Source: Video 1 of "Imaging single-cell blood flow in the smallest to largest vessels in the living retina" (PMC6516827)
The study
The authors use adaptive optics scanning light ophthalmoscopy (AOSLO), which corrects the blur of the eye's optics, to image blood flow in retinal vessels of living, anaesthetised normal C57BL/6J mice without surgery or dye, and develop an automated way to measure it.

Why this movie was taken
It is the conventional two-dimensional view of one vessel, a first-generation arteriole (lumen 25.3 µm) emerging from the optic disk and surrounded by nerve fiber bundles. Single panel, greyscale, label-free: brightness is directly backscattered 796 nm near-infrared light. The image is built by raster scanning, with fast 15 kHz lines horizontally and a slow 25 Hz scan vertically, so lines within a frame are not simultaneous. Eye motion has been corrected. 25 frames per second for 10 s (250 frames; the file holds 300, so some are repeats). Field 163.2 × 126.8 µm, about 0.28 µm per pixel. No clock or scale bar is visible in the frames shown.

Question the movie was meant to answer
What can be seen of the vessel and its contents at conventional frame rate, without a contrast agent, and is this frame rate enough to follow motion inside it?

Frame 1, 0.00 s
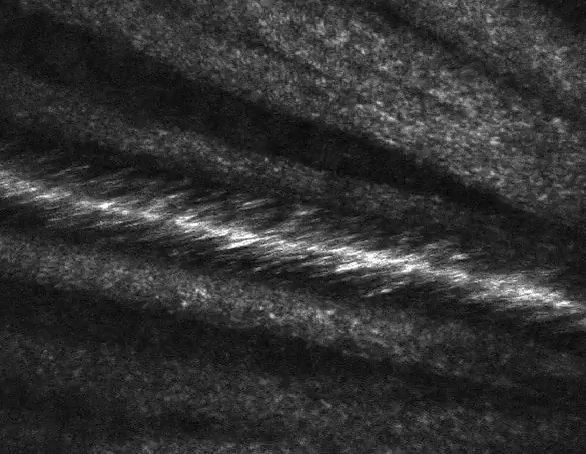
A first-generation arteriole carries oxygenated blood from the optic disk into the inner retina. Its smooth muscle wall sets vessel calibre, while each heartbeat drives a pulse of red cells and plasma through the lumen. Alongside it, bundles of ganglion-cell axons run back toward the optic nerve, visible as finely speckled bands; the dark strips among them are probably gaps between bundles. With no dye, contrast comes from near-infrared light scattered back by the tissue and blood cells themselves. The experiment asks whether 25 frames per second can follow those cells.

The arteriole is open and perfused. Its lumen holds a strongly scattering core, with dimmer flanks toward the walls, broken into fine streaks that lie oblique to the vessel axis, whereas the stationary axon bundles show only compact speckle. Moving blood cells, mostly red cells, probably make these streaks, because each shifts between successive scan lines, so a streak is not a cell's true shape. The bright core may reflect how central cells are oriented and return light; the dim flanks need not be cell-free and could include plasma, wall or weakly backscattering cells. Neither wall is sharply outlined. One frame cannot establish flow direction, speed or cardiac phase.

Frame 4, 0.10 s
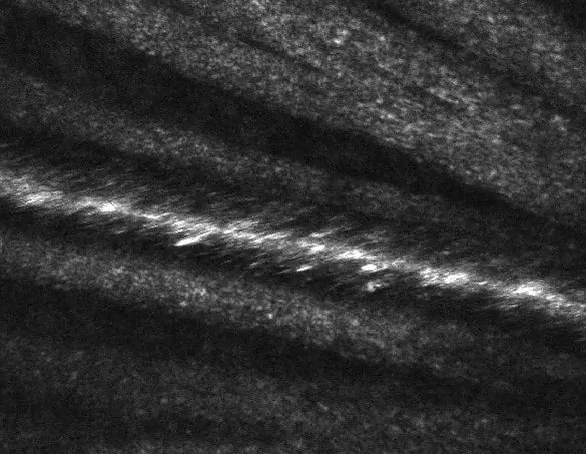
Blood keeps streaming through the arteriole, and its cells are exchanged so completely between frames that none can be followed. The short oblique streaks and bright clumps in the lumen form a new arrangement each time, while the neighbouring axon bundles keep recognisable speckle. That contrast supports moving blood cells, rather than fixed wall structures, as the source of the streaks. In other measurements, blood in mouse retinal arterioles moves at roughly 10 mm/s or more. At that speed a cell covers about 400 µm in 40 ms, more than twice the field, so 25 frames per second undersamples the flow.

The bright core persists as its cells turn over, so it probably reflects how passing cells scatter light rather than one lasting aggregate. A few compact bright bodies now lie between the core and one wall; red cells in favourable orientations, small clusters or a leukocyte could explain them. Lumen calibre shows no clear change, and cardiac phase remains unreadable.

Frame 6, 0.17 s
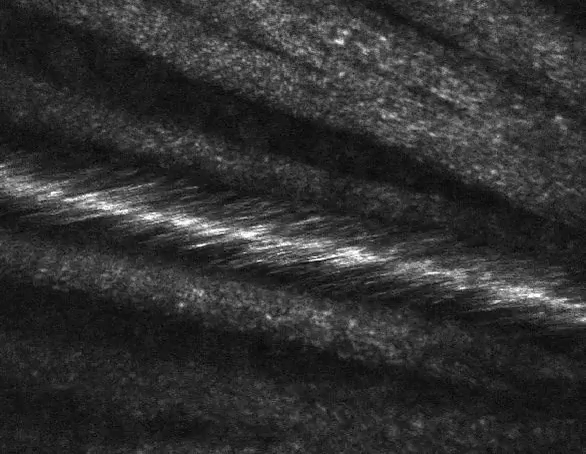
Blood in the arteriole has probably sped up, as the heartbeat's pressure wave would make it do. The streaks within the lumen are now longer, finer and tilted closer to the fast-scan direction than at 0.10 s, while the axon bundles keep the same speckle, which argues against eye motion. A faster cell moves farther between successive scan lines, so its image is drawn out and flattened. I said cardiac phase could not be read; streak tilt does in fact hint at relative speed, although two samples cannot establish a pulse. Under ketamine-xylazine, mouse heart rates of about 240 to 330 per minute have been reported, or roughly 0.2 to 0.25 s per beat (PMC8222234, PMC13104790), so 70 ms could span much of the change from diastole to systole.

The compact bright bodies have gone, consistent with cells carried onward rather than attached to the wall. Fine streaks now fill the dim flanks, so moving cells probably travel there too. The bright core persists and calibre shows no clear change.

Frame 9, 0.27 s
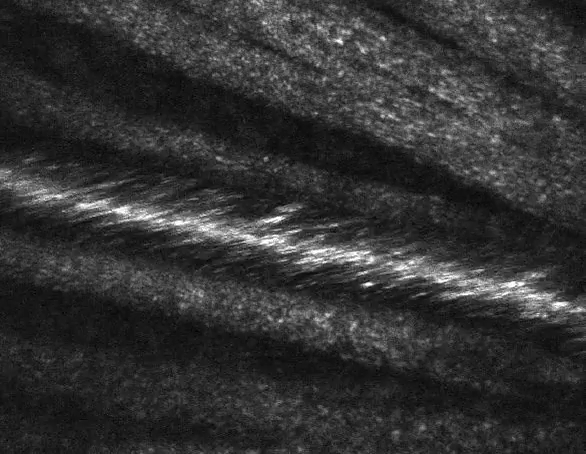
The blood in the arteriole is probably slowing again after the pulse wave. Cells in the lumen still draw long, fine, shallow streaks shortly after 0.17 s, but by 0.27 s their streaks are shorter, thicker and somewhat steeper, closer to those at 0.10 s. The axon bundles keep their speckle, so eye motion is an unlikely cause. A rise within about 70 ms followed by a decline strengthens the earlier inference of a systolic upstroke. Streaks are not yet as steep as at the slowest moment before that rise, so the run-off is probably unfinished and the whole beat must last longer than the 0.17 s seen here. With so few samples, the peak cannot be placed nor the heart rate measured.

A few bright bodies stand out again between the core and the walls. Slower cells smear less, so individual red cells or small clusters probably become easier to resolve; a leukocyte remains possible. Neither these bodies nor the streaks can be matched reliably between frames. Calibre shows no clear change, so the speed change needs no visible dilation or constriction.

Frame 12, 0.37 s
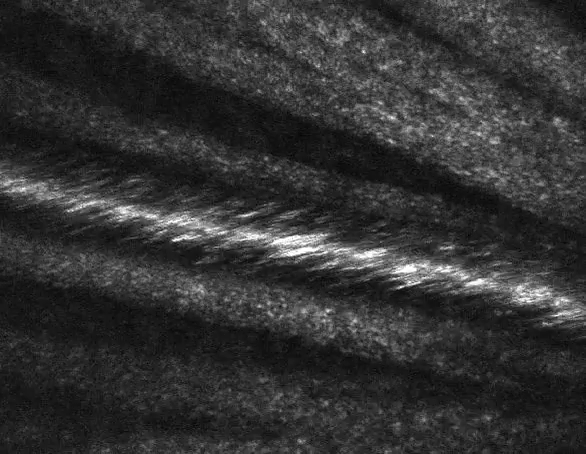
Blood keeps flowing one way through the arteriole, without another clear surge. The cells' streaks lean in the same sense in every frame so far, so no reversal appears even at the slower moments. By 0.37 s the streaks are somewhat thicker but little changed in tilt. If the earlier fast phase was systole, the next one has still not come at least 0.2 s after that upstroke began, which fits a long, gentle diastolic run-off.

The bright core now breaks into separate strong patches. Passing groups of red cells, similar orientations or interference between cells could explain them; they need not be aggregates.

Near one wall, similar bright bodies lie farther along the vessel in successive frames, tempting one to follow a single cell at under 1 mm/s. A cell that slow should look almost undistorted, yet the body at 0.27 s was drawn out obliquely. These are more likely different cells, a false match that sparse sampling invites.

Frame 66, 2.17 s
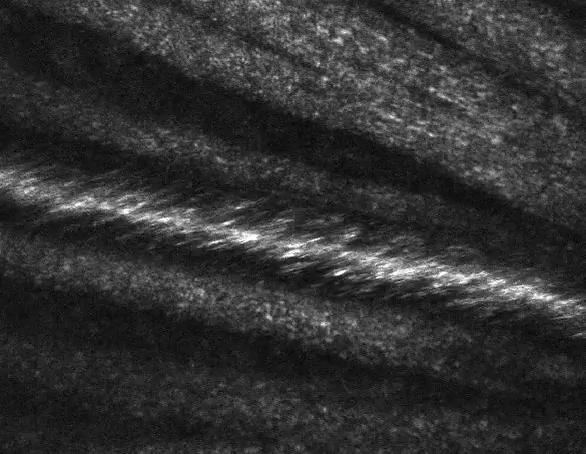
The heart drives the arteriole with a regular beat: blood cells show six upstrokes between 0.46 and 1.94 s, about 0.3 s apart, or roughly 200 per minute. In each, cells pass from short, steeper streaks to long, fine, shallow ones and then back, as around 2.01 s (fast) and 2.17 s (slow). The streaks run very roughly three times as far along the fast scan as across it; with the scan advancing about 4 mm/s, that implies about 10 mm/s or more, agreeing with the speed assumed earlier.

The vessel's course, core and apparent calibre have not visibly changed, so its smooth muscle has produced no obvious constriction or dilation, although poorly outlined walls could hide changes of a micrometre or so. The core's strong patches at 0.37 s have dispersed, as expected of passing cells.

The axon bundle beside the vessel keeps its layout but brightens and dims about every 0.4 s, a rhythm slower than the pulse. Breathing, which shifts the eye along the beam, is the likeliest cause: anaesthetised mice breathe about 150 to 180 times a minute (PMC8222234). Core brightness should therefore not be read as haematocrit.

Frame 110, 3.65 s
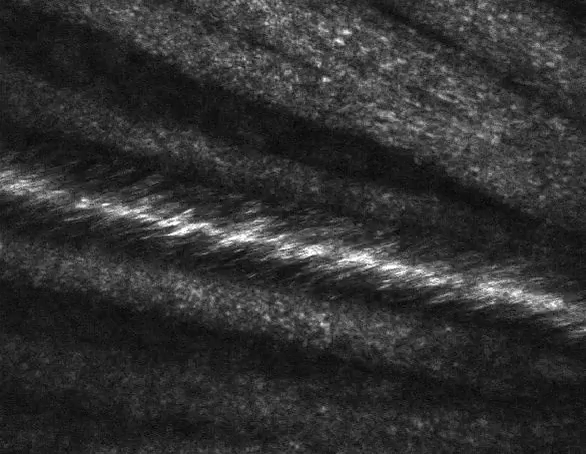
The arteriole keeps delivering pulsatile flow, and one beat now shows its shape: a quick rise followed by a slower decline. Cells in the lumen draw short, thick streaks with separate bright clumps around 3.38 s, then long, fine, shallow ones at 3.41 to 3.44 s. Their streaks begin to steepen from 3.48 s and are short and thick through 3.58 to 3.65 s. This asymmetry fits ventricular ejection sending a steep pressure wave, then arterial recoil sustaining flow through diastole. Upstrokes since 2.17 s still come just under 0.3 s apart, so the heart rate has held at about 200 per minute. Frames 40 ms apart give only about seven samples per beat, which blurs the peak.

The streaks never reverse tilt, and calibre and course look unchanged since 2.17 s, so vascular tone appears stable.

The axon bundles go on dimming and recovering about every 0.4 s, most sharply at 3.48 s. This dip comes just after a flow peak, but earlier ones fell at other points of the beat, so axial movement with breathing explains the cycle better than blood flow or any change in the axons.

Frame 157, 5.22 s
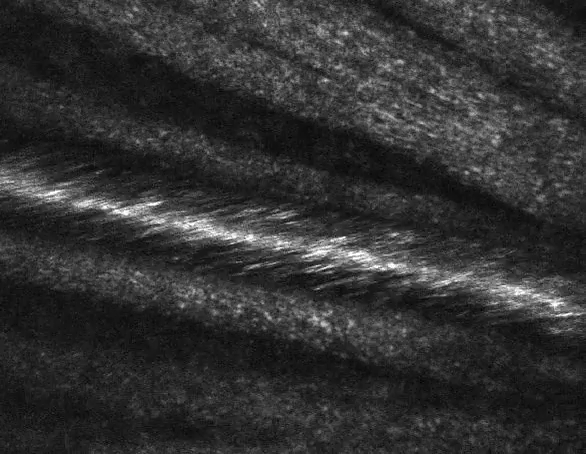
The heart is driving the arteriole with a regular beat, and a complete cycle is now visible. Blood cells draw long, fine, shallow streaks at 4.85 s, which thicken and steepen through 4.98 s and become short and clumped by 5.05 to 5.08 s; by 5.12 s they are drawn out again. Flow therefore declines over about 0.2 s and recovers in roughly one frame, probably as ejection follows diastolic run-off. Beats still average near 0.3 s, about 200 per minute. This one is slightly longer, and at 5.05 s its cells draw the steepest streaks so far, as expected when diastole gives flow more time to run down. Frames 40 ms apart reveal the rhythm but cannot resolve the upstroke.

The finer streaks at 5.22 s than at 3.65 s reflect a different phase of the beat, not a lasting rise in flow. Streaks never reverse tilt, and calibre is visibly unchanged. The axon bundles keep their slower cycle of about 0.4 s and dim around 5.02 to 5.12 s, this time beginning during slow flow; their brightness is thus not tied to blood speed, and breathing remains the likely cause.

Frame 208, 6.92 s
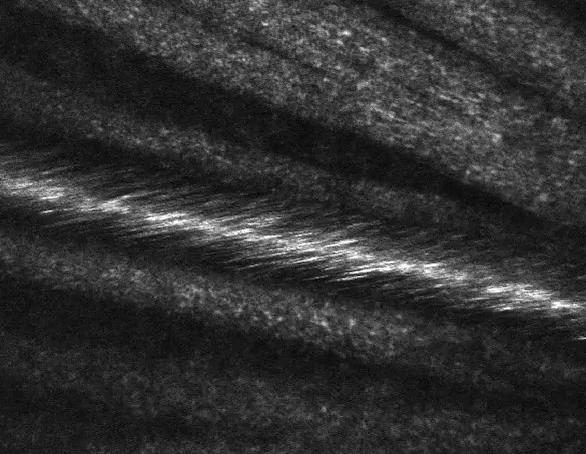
The heart has quickened. Until about 5.7 s the arteriole's blood cells surged every 0.3 s; from then on upstrokes come about every 0.24 s, so the rate has risen from roughly 200 to 250 per minute. The last beat shows it: short, clumped streaks at 6.66 s, longer, shallower ones from 6.69 to 6.76 s, then thickening through 6.82 to 6.89 s before long, fine streaks return at 6.92 s. Streaks also tend to steepen less between beats than before, probably because a shorter diastole leaves flow less time to run down. What quickened the heart is not shown; drifting anaesthetic depth or autonomic tone could do it. The axon bundle's cycle of about 0.4 s has not changed, so breathing, if that is its cause, did not quicken with the heart.

Bright bodies near one wall again resemble one slow cell from 6.66 to 6.82 s, but their spacing is erratic, they are drawn out obliquely, and they appear to drift the opposite way from those near 0.27 s. Successive fast cells explain them better than a rolling leukocyte.

Calibre and course look unchanged since 5.22 s, so vascular tone shows no lasting shift.

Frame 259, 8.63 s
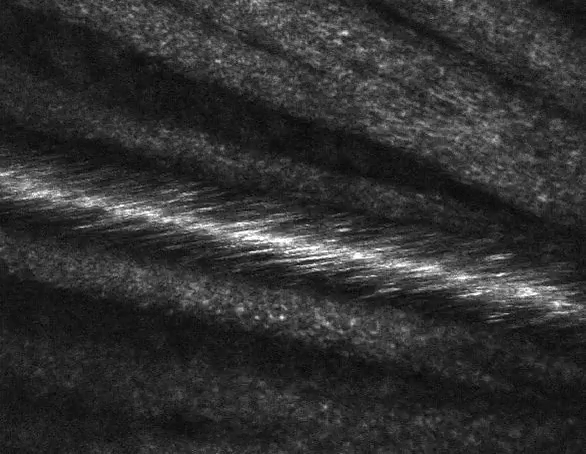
The heart holds its faster rhythm, and the arteriole receives seven more beats between 6.92 and 8.63 s, averaging 0.24 s, or about 250 per minute. In the last of them blood cells make shorter, thicker streaks from 8.26 to 8.36 s, then long, fine, shallow ones at 8.39 s. These thicken and steepen through 8.53 s and flatten again at 8.63 s. The quickening is thus a sustained change in rate, not one early beat.

Both 6.92 and 8.63 s fall just after an upstroke, and their similar streaks and calibre suggest little change in early-systolic speed or vascular tone. Between beats the streaks still steepen less than they did at the slower rate. At about six frames per beat, streak tilt reveals the pulse but individual cells remain untrackable.

The axon bundles dim from 8.49 to 8.60 s, then regain the same bright specks. This is one turn of their continuing cycle of about 0.4 s, so axial movement, probably breathing, is likelier than structural change.

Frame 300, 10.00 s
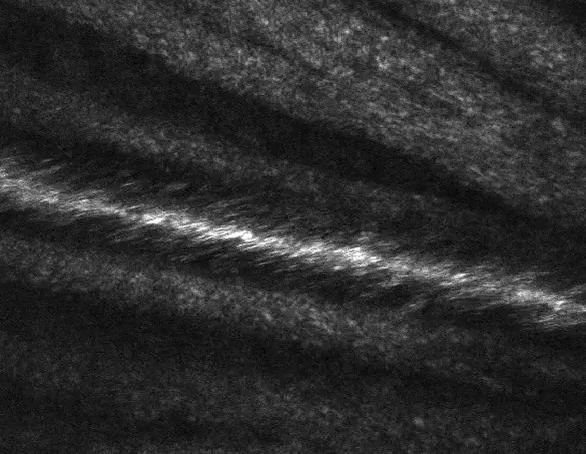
The heart's fast rhythm breaks near the end. The arteriole's cells surge every 0.24 s up to 9.33 s, but the next strong upstroke comes only at about 9.73 s, some 0.4 s later. In between, streaks flatten faintly for one frame near 9.53 s, then turn coarse and clumped and reach one of their steepest tilts at 9.70 s. Either the heart paused, or an early, poorly filled beat ejected too little blood to speed the flow; without an electrocardiogram these cannot be told apart. Flow runs down further in the longer gap, as recoil of the arteries alone would predict. After long, fine streaks from 9.73 to 9.80 s, cells draw shorter, steeper ones by 10.00 s with no new upstroke, so the beat has not clearly returned to 0.24 s.

The vessel's dim flanks fade at 10.00 s together with the axon bundles, so axial movement and the slow phase of the beat probably explain the narrower-looking stream better than constriction or a cell-free layer. Course is unchanged and streaks have not reversed tilt. Over 10 s, blood cells reveal one-way, pulsatile flow without dye, but at 25 frames per second they cannot be followed individually.

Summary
A first-generation arteriole carries blood from the optic disk into the inner retina; its smooth muscle sets calibre while the heart supplies pulsatile pressure. Throughout, cells filled the lumen as oblique streaks, forming a bright core with dimmer, flickering flanks, while the neighbouring axon bundles kept their layout. With each beat streaks became long, fine and shallow within one or two frames, then shortened and steepened over 0.1 to 0.2 s, consistent with a fast systolic rise and slower diastolic run-off. About 36 beats passed in 10 s, but not evenly: they came about every 0.3 s (roughly 200 per minute) until 5.7 s, then about every 0.24 s (250 per minute) until 9.33 s, followed by a gap of about 0.4 s before the next strong upstroke. Streak tilt implies speeds of very roughly 8 to 20 mm/s and never reversed, although scan direction would be needed to tell which way blood ran. The stream of moving cells, about 21 µm wide, kept its average width to within about half a micrometre from one 2 s stretch to the next, so no lasting change of calibre was seen.

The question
On frame rate the answer is clear: 25 frames per second cannot follow individual cells. The contents of the lumen are new in every frame, whereas bundle speckle persists, and in the kymograph the lumen flickers with no continuous tracks. At 10 mm/s a cell travels about 400 µm between frames, beyond the field, so apparent slow movers near the wall, which drifted one way near 0.27 s and the other near 6.7 s, were probably false matches. Streak tilt within each frame still resolves the heartbeat, at six or seven samples per beat, though not its upstroke. On what can be seen, the answer is partial. Without dye, moving cells, the bright core and a relative pulse (compare 6.92 with 10.00 s) are visible, but true cell shapes and types are not, and neither wall is sharp enough to measure small calibre changes within a beat.

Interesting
1. The heart changed rhythm. The step from 0.3 to 0.24 s near 5.7 s is fairly certain. A separate line-scan recording of the same vessel shows the same two intervals, with gaps of nearly 0.4 s where the faster rhythm gives way to the slower. This animal therefore probably alternates between two rates; anaesthetic depth, autonomic tone or disturbed conduction could cause this, and a weak early beat could account for the gap near 9.5 s. Simultaneous electrocardiogram and respiration recording would decide.

2. The axon bundle beside the vessel brightens and dims about 2.6 times a second throughout, while the pulse runs at 3.4 and then 4.2 per second. That matches breathing in anaesthetised mice, about 150 to 180 per minute (PMC8222234), and breathing and heartbeat are both known to move unregistered images of the mouse retina (PMC7556865). The large bundle farther away does not follow in step, which fits a depth or tilt shift better than a change in illumination or in the axons. Confidence is moderate to high; respiratory gating and imaging at several focal depths would test it.

3. The core's two flanks differ. The brightest line lies within about 1 µm of the middle of the moving stream, yet 7.5 µm from it one flank scatters more than twice as strongly as the other, and this held for all 10 s. Shear-aligned red cells may backscatter most where they face the beam, focus may be tilted across the vessel, or cells may be unevenly distributed after a branch. The asymmetry is fairly certain, the cause unknown. Tilting the beam would move an optical effect; fluorescently labelled red cells would show real distribution.

